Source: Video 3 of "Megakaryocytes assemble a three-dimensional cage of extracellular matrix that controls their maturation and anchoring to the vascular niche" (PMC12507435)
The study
The authors examine how the extracellular matrix around megakaryocytes, the large cells that produce platelets, is organised at bone marrow sinusoids (blood vessels), and what integrins, laminin α4 and matrix proteolysis contribute to it, using mutant mice, inhibitors and imaging.

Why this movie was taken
To follow megakaryocytes live in the marrow of mice lacking β1 and β3 integrins in the megakaryocyte lineage (Itgb1-/-/Itgb3-/-). It is intravital two-photon imaging of the calvarial (skull) bone marrow of an anaesthetised mouse. Green: intravenously injected AF488-conjugated anti-GPIX antibody, used to mark mature megakaryocytes. Red: injected fluorescent dextran filling the sinusoids (rhodamine dextran in the caption, Texas Red 70 kDa dextran in the methods). Single panel; no control mouse is shown. The printed clock runs from 00:00:00 to 01:07:00, most likely hours:minutes:seconds, though the format is not stated. Scale bar 20 µm.

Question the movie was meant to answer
How do the green-labelled cells behave over time, in shape and in position relative to the red-labelled vessels?

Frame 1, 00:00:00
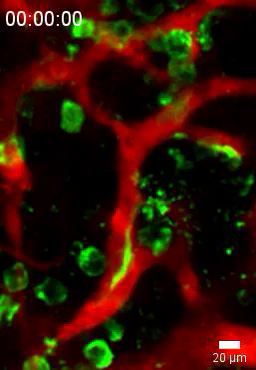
This is a sinusoid network in skull marrow, where dextran fills the vessel lumens and megakaryocytes occupy the unfilled tissue between them. Anti-GPIX binds a platelet-adhesion receptor subunit on the surface of mature megakaryocytes, and also on the platelets and fragments derived from them. Normally, megakaryocytes mature against the thin sinusoid endothelium and its matrix, then push proplatelets through the wall into the blood, where flow helps break them into platelets. β1 and β3 integrins grip matrix proteins such as laminin, collagen, fibronectin and fibrinogen. Deleting both tests whether that grip holds the cells in place outside the vessel.

At time zero the cells are in several states. Many are rounded, about 25 µm across and brightest at the rim, as expected for a surface antigen; some lie in the interstitium and others abut a sinusoid. A smooth strand roughly 60 µm long lies along the central sinusoid, overlapping the dextran. Its upper end continues as a faint, thinner strand toward GPIX-positive clumps and specks beside the vessel, which suggest a fragmenting cell or shed pieces. The strand is therefore probably a process of that megakaryocyte stretched inside the lumen, though one pressed on the wall above or below could look the same. One frame shows neither movement nor, without a control, what integrin loss causes.

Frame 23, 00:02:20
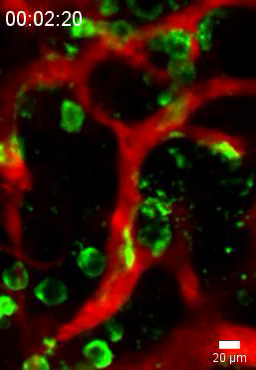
The GPIX-positive strand in the central sinusoid is deforming within minutes, while the rounded megakaryocytes in the interstitium hold their place and shape. Its bright body draws up from the lower end while the upper part stays put, so it shortens from nearly 60 to about 40 µm and becomes thicker and blunter. This happens steadily over the first 80 seconds, and the strand then changes little. Throughout, a faint curved link joins its upper end to the clumped megakaryocyte beside the vessel, so the strand is probably a process of that cell, held at one end. The shortening then fits recoil through actomyosin tension, or flow acting on a pliable body, though part of it could also have tilted out of the optical section. A faint thread still trails beyond the blunt lower end and no piece visibly breaks away, so this is not evidence of platelet release.

The elongated cell in the right-hand sinusoid branch also thickens into a shorter, blunter shape. At the left edge, a lobed cell or cluster appears compact by 00:20, too abruptly to exclude a change of plane.

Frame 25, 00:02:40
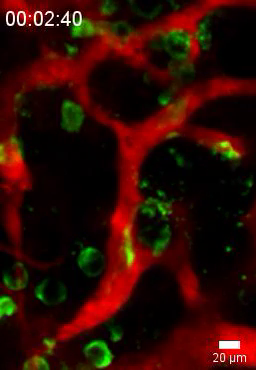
The megakaryocytes and vessels keep their arrangement over these 20 seconds. GPIX signal falls to about 60% in every cell at once while outlines and positions are preserved. That uniform step points to a change in excitation or detection, not to loss of the receptor or a shift of focus, so the hollower look of the rounded cells reports no change in them.

The strand in the central sinusoid stays in the same place at nearly the same length, so its earlier shortening has paused. A body still holding its position is more likely attached or wedged than drifting free in the blood, and the faint link to the clumped neighbour remains.

The rounded megakaryocyte left of the central sinusoid keeps a short, hooked process pointing into the interstitium, away from that vessel. It could be a small protrusion or an adjoining fragment, and it shows no growth.

In the right-hand branch, the GPIX-positive cell now looks patchier, as separate clumps rather than one smooth body. Its brightest parts were at the display limit before, so the dimmer signal may only be revealing clumps already there, and no piece is seen leaving it.

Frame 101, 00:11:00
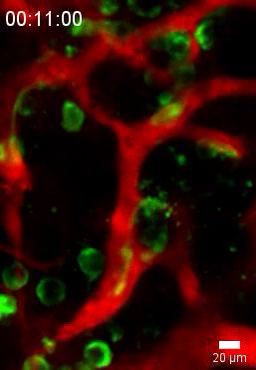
The GPIX-positive bodies that overlap the sinusoids keep remodelling, while the rounded interstitial megakaryocytes stay put. The central strand holds nearly still until 09:40, then by 11:00 its lower end lies roughly 25 µm further along the vessel and it is dimmer and beaded, with two swellings joined by a thinner stretch. That resembles a proplatelet being drawn out, probably by flow or microtubule-driven extension, but no piece is seen to detach. The faint link from its upper end along the border of the neighbouring clumped megakaryocyte persists through the pause and is thinner once the strand is drawn out. A tether to that cell would explain how the strand resisted flow.

From about 08:20 the same clumped cell's lower pole lengthens into a small knob overlapping dextran at the vessel fork, possibly a second process entering the lumen.

In the right-hand branch, the patchy cell smooths into a thin strip along the vessel, so its earlier clumping was not progressive fragmentation. A spindle-shaped body in the upper branch and a thin strand along the left sinusoid become clearer, through either remodelling or a focal shift.

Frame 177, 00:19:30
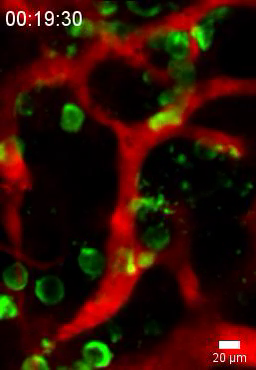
The megakaryocyte material in the central sinusoid recoils instead of releasing a piece, so the earlier draw-out was reversible. The beaded strand stays extended until about 13:40. By 16:50 its lower end has pulled back, leaving a compact patch about 25 µm long, with no bead seen departing. This repeated stretch and recoil fits a flexible body anchored at its upstream end, with flow and cortical tension probably competing.

The thread I proposed as its tether is lost by about 16:50, yet the patch stays put, so its anchor may lie elsewhere. The knob at the fork has rounded up and briefly seems to join the patch at 18:10, through contact or overlap in projection.

The neighbouring clumped megakaryocyte now looks like two bodies: a dim round one below and a ragged bar above. The bar's vessel-facing end comes to overlap the dextran edge, possibly a process entering the lumen. The spindle in the upper branch becomes brighter and blunter, while the rounded interstitial cells remain in place.

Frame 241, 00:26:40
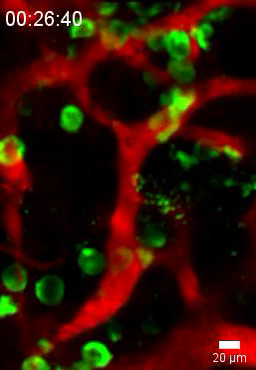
The neighbouring megakaryocyte loses a large piece of itself, most probably into the central sinusoid, the strongest sign of release so far. From 19:30 to 21:40 its bar-shaped part pushes further over the dextran while the bright strand lengthens down the vessel. At 21:40 a thin thread about 80 µm long joins the bar to a terminal knob, reviving my idea that the strand was tethered to this cell. By 22:40 the bar's end bulges into the vessel as a teardrop and the knob is parting from the strand behind it. At 22:50 the strand, knob and most of the bar are gone together, leaving interstitial specks. Nearby cells remain in view, so a focal shift is unlikely; loss within about 10 seconds fits a tether giving way and flow carrying everything off, though the departure itself falls between frames.

A dim round body about 20 µm across persists at the fork, so my earlier "patch" probably combined this body with the mobile strand.

In the upper branch, the blunt spindle reshapes into a dim lobe and narrow strip, with a bright mass further up the branch. The rounded interstitial megakaryocytes stay put.

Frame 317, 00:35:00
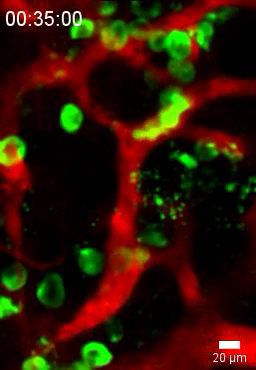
The GPIX-positive megakaryocyte material in the upper sinusoid branch is reorganising and advancing toward the central vessel while staying connected. Its narrow strip first contracts into a round knob by 29:20, then re-extends from 30:50. Meanwhile the bright mass behind shifts down the branch and covers the dim lobe, leaving by 35:00 one thick, continuous body nearly 70 µm long, its tip about 25 µm nearer the junction. The mass, strip and lobe I described separately may therefore belong to one cell. A portion lies beside the dextran at the vessel edge, so the cell may straddle the wall and feed its bulk into the lumen, though overlap in depth could look the same. No piece detaches.

In the right-hand branch, the thin strip breaks up into bright dots beside a dim, hollow rounded body by about 33:00. The same material had already parted into clumps around 15:30–19:30 and rejoined into a strip, so this is more likely local remodelling or membrane clustering than lasting fragmentation. The specks left in the interstitium become more discrete but stay there, as expected of material outside the bloodstream. The two bodies at the fork and the rounded interstitial megakaryocytes hold their positions.

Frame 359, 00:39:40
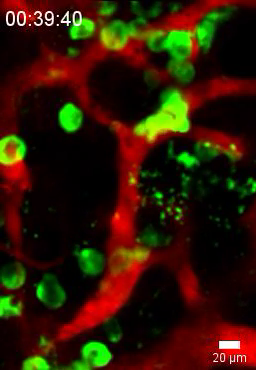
The large GPIX-positive body in the upper sinusoid branch pushes into the junction, then shortens and thickens there instead of releasing a piece. Its tip advances under 10 µm by 36:00 and curls toward the central vessel by 37:20, as a pliable process deflected by flow might. From 38:10 the tip withdraws into short, blunt lobes while the rear broadens, and by 39:00 a rounded bulge protrudes toward the mouth of the right-hand branch. The cell mass now covers most of the dextran at the branch mouth, which fits bulk cytoplasm entering the lumen and perhaps lodging there, although overlap in depth remains possible. Contraction or compression against the wall could produce this change.

A narrow dark cleft also opens and lengthens within the mass from 38:10. It may be a membrane fold or the border between two apposed cells, so my single-cell reading is less secure.

In the interstitium, a thin upright strand becomes clearer beside the bright fragment. The rounded megakaryocytes remain in place.

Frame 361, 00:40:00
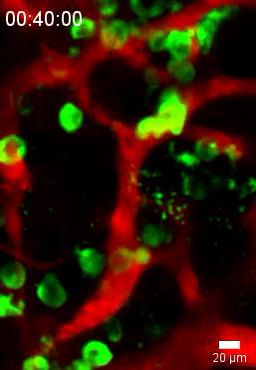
The GPIX-positive mass at the upper junction keeps rounding up and stays in place, with no piece released. Between the two views its small front lobes merge into one thicker, blunt lobe whose leading edge barely moves, while the bulge facing the right-hand branch pulls back by several µm. Cortical contraction of a pliable cell lodged at the junction could do this, as could cytoplasm shifting forward within it.

The dark cleft shrinks to a faint spot, so it was not a lasting gap. That slightly favours a membrane fold over a border between two cells, but the interstitial fragments all change at once at the 40-minute mark, as they did at exactly 20 minutes. The recording probably restarted here with a slightly different focus, and more than the printed 20 seconds may have passed. Dim round bodies also sharpen in the speckled interstitium, above the fork and near the left sinusoid. Their appearance, and the rounder knob at the fork, should not be read as new cells or migration. The rounded interstitial megakaryocytes remain in place.

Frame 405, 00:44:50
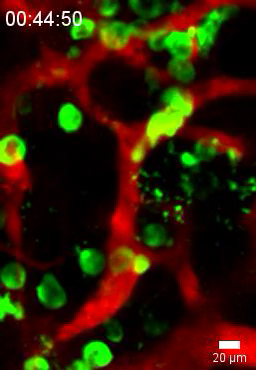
The megakaryocyte mass at the upper junction stops rounding up and sends a process into the central sinusoid, with its bulk staying behind. Its blunt front splits into two lobes by 00:40:50. One becomes a knob on a neck by 00:41:40, while the other remains a short spike. After little change around 00:42:20–00:43:00, the neck lengthens and thins, carrying the knob about 25 µm beyond the starting front by 00:44:50.

This resembles early proplatelet formation, and the process bends down the same vessel as the earlier lost strand, which strengthens the intraluminal reading. Averaging roughly 5 µm/min, it outpaces the near 1 µm/min typical of proplatelets in culture, so flow is probably pulling on it. The knob remains attached, so nothing has been released. The rear mass realigns along the vessel, and a crease reappears within it, leaving the one-or-two-cell question open.

At the fork, the small knob brightens and shifts several µm but stays against the dim round body. The rounded interstitial megakaryocytes remain in place.

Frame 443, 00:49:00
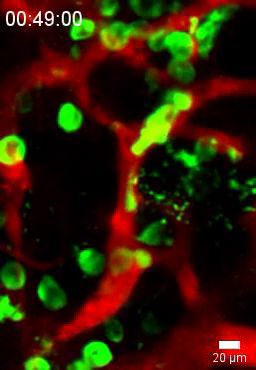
The junction megakaryocyte's process is drawn far down the central sinusoid and is close to parting from its parent. The knob barely advances until about 00:46:10, then travels some 45 µm down the vessel by 00:49:00, roughly 15 µm/min. Its neck thins to a thread by 00:47:30. By 00:49:00 the thread fades upward to almost nothing within 10 µm of the parent front, so the link may be breaking, but no clean gap is seen. The distal piece, about 25 µm long, resembles a large proplatelet fragment. It moves far slower than free-flowing blood, so it is probably still tethered or dragging along the wall.

The parent body stays at the junction and pushes a thicker tongue toward the same vessel from 00:47:00, so it may be starting another extension. A persistent cleft and notch now set off a rounded rear lobe, which tips me back toward two apposed cells.

Above the fork, the dim round body turns angular by 00:47:00, pointing toward the sinusoid; nearby specks change too, so focal shift could contribute. The rounded interstitial megakaryocytes stay put.

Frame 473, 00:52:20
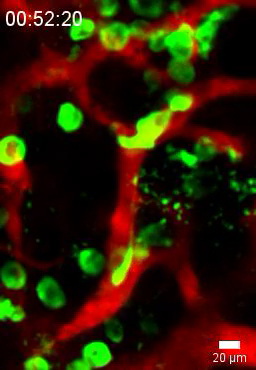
The extension in the central sinusoid is now held by the vessel wall more clearly than by its parent. Its knob travels about 70 µm further, fastest before 00:49:40, then more slowly. It follows the vessel past the fork and stretches into a body nearly 40 µm long, which strongly supports an intraluminal location. Behind it, a thread draws out from a GPIX-positive spot that stays fixed at the vessel edge. A spot has been visible at this place since before the process formed, so the thread has probably caught on it or adhered there, and this anchor holds the process against flow. From about 00:49:10 the stretch between spot and parent falls to background, so the link to the cell may already be cut. Dim signal below the parent around 00:51:20–00:52:00 leaves that open.

The dim round body at the fork stays as the knob passes, so they are separate.

The parent megakaryocyte's tongue bends across the vessel mouth from 00:51:20 instead of following the knob. Its rear lobe narrows at the cleft, further favouring two apposed cells, while a dimmer oval in the main body may be nucleus.

In the upper branch, a thin process curls into a hook by 00:50:10, then folds against a round megakaryocyte by 00:52:00. The rounded interstitial cells stay put.

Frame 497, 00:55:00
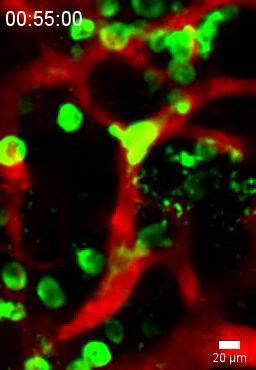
The megakaryocyte at the junction moves its bulk toward the central sinusoid while its earlier extension is drawn out and lost from view. The extension's tip advances roughly 30 µm by 00:54:10, and the body stretches into a beam about 70 µm long by 00:53:40. It then thins and dims, leaving only faint wisps at 00:55:00. Flow has probably pulled it below detectable thickness or carried it off, but no break is seen and a change of depth remains possible. The dim body at the fork stays.

The parent cell's main body shifts about 15 µm forward and compacts from an elongated shape into a triangle. A blunt lobe now points down the central sinusoid toward the fixed bright spot, while the earlier tongue becomes a stub at the left branch mouth, perhaps bracing the cell. The rear lobe stays behind as a smaller bead joined by a dim, tapering bridge from 00:53:40. This suggests a trailing tether within one cell and weakens my two-cell reading. The rounded interstitial cells stay put.

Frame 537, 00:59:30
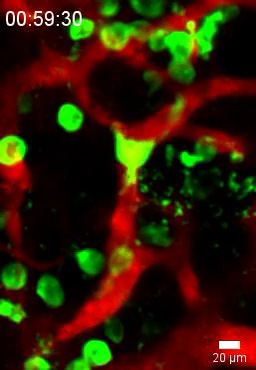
The junction megakaryocyte is moving as a whole cell into the central sinusoid, not just extending processes. Its front lobe keeps lengthening until 00:57:00, then vanishes by 00:57:20, leaving a point and a faint wisp. The cell outline shrinks by about a fifth while its rear holds still, so the lobe was probably shed into the flow rather than withdrawn, although its departure is not seen. The rear bead swells along the upper branch at 00:58:10. At 00:58:20 a bridge of GPIX signal runs from it into the main body, which bulges at the rear. A dim strip then remains in the branch, so much of the bead's contents probably rejoined the body, again favouring one cell. By 00:59:20 a new neck enters the narrower vessel, and by 00:59:30 the rear has advanced about 15 µm since 00:55:00. The funnel shape suggests flow is squeezing a cell wedged in the lumen, while the fading stub at the left branch may be its last hold. The vessel pattern never changes as the cell passes over it, so it serves as a map and cannot report whether blood is blocked or flowing behind the cell.

At the fork, the knob rounds into a bead about 13 µm wide by 00:56:20, shifts into the lumen at 00:57:20, and is gone by 00:57:40. It was probably released, leaving the dim round body in place. The rounded interstitial megakaryocytes stay put.

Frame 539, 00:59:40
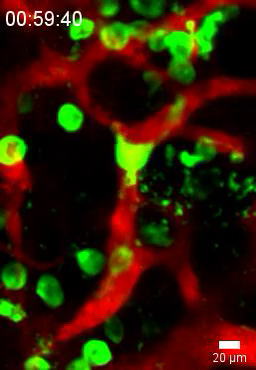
The junction megakaryocyte keeps sliding into the central sinusoid, with its bulk moving faster than its leading tip. In these 10 seconds its rear edge and shoulders advance about 3–4 µm while the front of the neck gains only 1–2 µm, so the neck becomes shorter and stubbier. The cell body is therefore catching up with its own process, not growing a longer one. Its neighbours do not move, which makes a focal shift or tissue drift unlikely.

The rear edge is concave, with the centre bowed downstream and the corners trailing along the vessel walls, the left one as a thin tail toward the left branch. That shape fits blood pressure pushing the middle of a soft plug while the wall drags on its sides, so some hold probably persists despite β1/β3 loss. Flow itself is not measured here, so this reading rests on shape alone. No piece is seen to detach, and the interstitial cells and fragments are unchanged.

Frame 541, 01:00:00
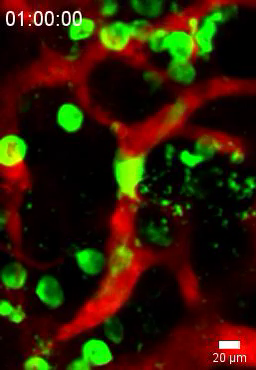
The junction megakaryocyte now lies fully inside the outline of the central sinusoid. Its front and rear are about 12 µm further along and its centre about 16 µm, as the neck is taken up and its length falls from about 50 to 40 µm. By the printed clock that would exceed 30 µm/min. However, the interstitial fragments beside the vessel change abruptly at exactly 01:00:00, as they did at 20 and 40 minutes, so the recording probably restarted here. An unrecorded interval may lie between the two views, and a speeding-up cannot be claimed.

As it enters the narrower vessel, its shoulders fold in, from about 35 to 25–28 µm wide, and the thin neck is absorbed into a broad, tapering front. This looks like a soft cell being moulded by the lumen, probably under flow, though active contraction could contribute. The tail toward the left branch is gone, leaving only a dim spot at the branch mouth. Losing that hold as the cell moves on fits the tail having been a brake, either retracted or torn off.

No platelet-sized pieces are seen to detach. The dim body at the fork and the rounded interstitial megakaryocytes stay put.

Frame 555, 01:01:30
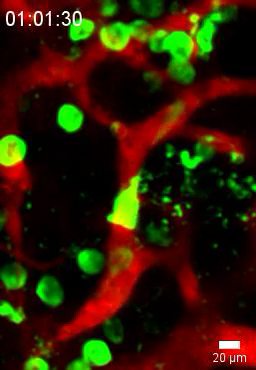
The megakaryocyte keeps moving down the central sinusoid, but as a dragging plug that catches on one wall. Its front advances about 30 µm in 90 seconds, roughly 20 µm/min on average, but in steps: about half of it comes in the first 30 seconds, then the cell nearly stalls until 01:01:00 before its front moves on. From 01:00:50 its rear becomes lopsided: the left shoulder slides on while a tail stretches along the right wall. Between 01:01:20 and 01:01:30 the tail barely moves while the front gains about 5 µm, so the cell lengthens to nearly 50 µm. The tail ends close to the wall spot that had earlier held the thread of the cell's own process, so the same site may be snagging it. Friction, or adhesion receptors other than β1/β3 integrins, probably resists the flow there.

The tapered front flattens into a straight edge spanning the lumen, and its left corner spreads along the wall. This fits a soft cell filling the vessel, though active spreading is possible. No piece detaches.

In the right-hand branch, a small GPIX-positive spot brightens beside the dim body, and the neighbouring interstitial fragment bends into a V. The rounded interstitial megakaryocytes stay put.

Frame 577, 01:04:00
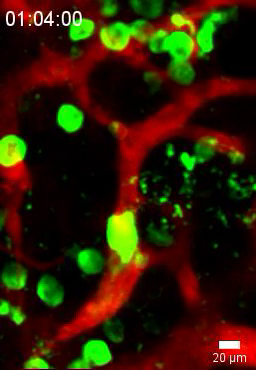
The megakaryocyte in the central sinusoid is held by its trailing tail, then breaks or pulls free and slides on, while a separate GPIX-positive piece is swept downstream. From 01:02:00 to 01:03:00 the tail's end stays fixed on the right wall while the tail thins. The front gains only about 5 µm as the body swells from a wedge into an oval, with small lobes at its front. By 01:03:30 the tail is gone and the cell moves at about 20 µm/min. The attachment site is the wall spot that was there before the cell arrived and earlier held the thread of its process. That supports a local adhesive brake, probably through non-β1/β3 receptors or simple entanglement.

The strip in the upper branch slides toward the junction at 01:03:20, with a dim fragment ahead of it reaching the cell's tail, and is gone at 01:03:30. At 01:03:40 an elongated piece nearly 40 µm long lies in the sinusoid beyond the cell, and by 01:04:00 only haze remains. It may be the strip carried past the cell, in which case the cell does not seal the lumen, or a fragment shed from its front.

By 01:04:00 the cell, still about 50 µm long, covers much of the dim fork body, and a small patch brightens beside its tip. In the upper branch, a process swings roughly 14 µm sideways into a hook. The rounded interstitial megakaryocytes stay put.

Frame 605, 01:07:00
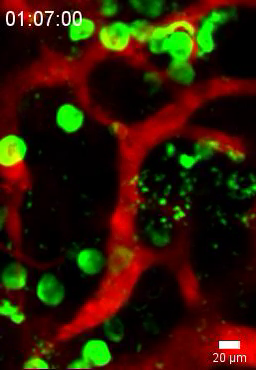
The intact megakaryocyte breaks loose and is carried out of view, so this cell enters the circulation largely whole rather than as proplatelets. It slides about 12 µm by 01:04:20, then its front covers roughly 60 µm in the next 30 seconds, over 100 µm/min. At 01:04:50 it tapers into the lower sinusoid, trailing a thin tail across the dim fork body, and by 01:05:30 body and tail are gone. Loss of the last wall hold, plus the wider vessel, probably let flow take it; it may have passed below the imaged plane.

The dim fork body, hollow-centred and about 20 µm wide, stays put, so it is probably anchored at the wall or outside the lumen. In the upper branch, the hooked process arches around a round megakaryocyte but remains attached.

The rounded interstitial megakaryocytes remain in place, so integrin loss does not set every cell moving. Weakened anchorage could explain this whole-cell entry, but without a control the movie cannot establish that.

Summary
Megakaryocytes normally mature against the sinusoid wall and extend proplatelets into the blood, which helps break them into platelets. Here both β1 and β3 integrins, receptors that grip matrix, are missing. Some GPIX-positive megakaryocytes reshape at or inside sinusoids, while most rounded ones stay put.

A strand in the central sinusoid, linked from the start to a neighbouring megakaryocyte, shortens, stretches and recoils (00:00–00:19:30). It disappears with part of that cell between 00:22:40 and 00:22:50, probably carried off by flow. In the upper branch, megakaryocyte material gathers into one large body by 00:35:00. It sends a process down the central sinusoid from 00:40:50, which catches on the wall, thins and is lost from view by 00:55:00. A front lobe vanishes between 00:57:00 and 00:57:20. The cell body then follows: it wedges at the junction by 00:59:30, enters the narrower vessel by 01:00:00, is held by a tail until about 01:03:00, and is gone by 01:05:20. Its speed rises from about 20 µm/min after the tail frees to over 100 µm/min, suggesting that flow takes over as wall hold fails.

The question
The movie answers this partly. It clearly shows one large megakaryocyte changing shape and moving along a sinusoid: it spans the vessel mouth at 00:59:40, moves downstream from 01:00:00 to 01:04:50, and is absent by 01:05:20. Its moulding to the vessel outline and its fast travel along the vessel's course strongly support an intraluminal position. The vessel image itself does not change during the movie, even under the passing cell, so it maps where vessels lie but cannot show plasma being displaced, blocked or flowing back. Entry through the wall is not seen, because the cell already overlaps the upper branch when it becomes distinct (00:26:40–00:35:00). Other GPIX-positive bodies extend, recoil or are lost, whereas the rounded interstitial cells move only a few µm. Abrupt field-wide changes at exactly 20, 40 and 60 minutes suggest recording restarts, so movement across those points should not be timed. Without a control, the movie cannot show that integrin loss causes this, or how often whole cells enter vessels. In other work, skull-marrow megakaryocytes of normal mice released long proplatelets, whereas whole cells entered sinusoids when RhoA was missing (PMC5481742), so whole-cell entry has more than one possible cause.

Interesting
1. The moving cell sticks and slips at one place: its tail is held (01:02:00–01:03:00) at the GPIX-positive wall spot that earlier held the thread of its process and was visible before either arrived. Some hold therefore remains without β1/β3. GPIb and GPVI are candidates, since platelets lacking both integrins keep normal levels of them (PMC12396298), but simple snagging would look the same. The behaviour is clear, the cause a guess. Blocking these receptors while measuring local flow would test it.

2. A piece nearly 40 µm long appears downstream of the cell at 01:03:40, just after a strip of similar width leaves the upper branch (01:03:20–01:03:30). If it is the same strip, blood still passes the wedged cell. I am sure both events occur, but only moderately that they are one object. Faster imaging with a live plasma marker could tell.

3. Several rounded interstitial megakaryocytes change from rim-bright to filled (compare 00:00:00 with 00:44:50 and 01:07:00). They could be internalising antibody or moving it into the internal membrane system. However, overall signal climbs after 00:02:40 until large parts of several of these cells reach the display limit, which hides rim contrast, so confidence is low. Unsaturated z-stacks with a surface-quenching antibody and control mice would test this.

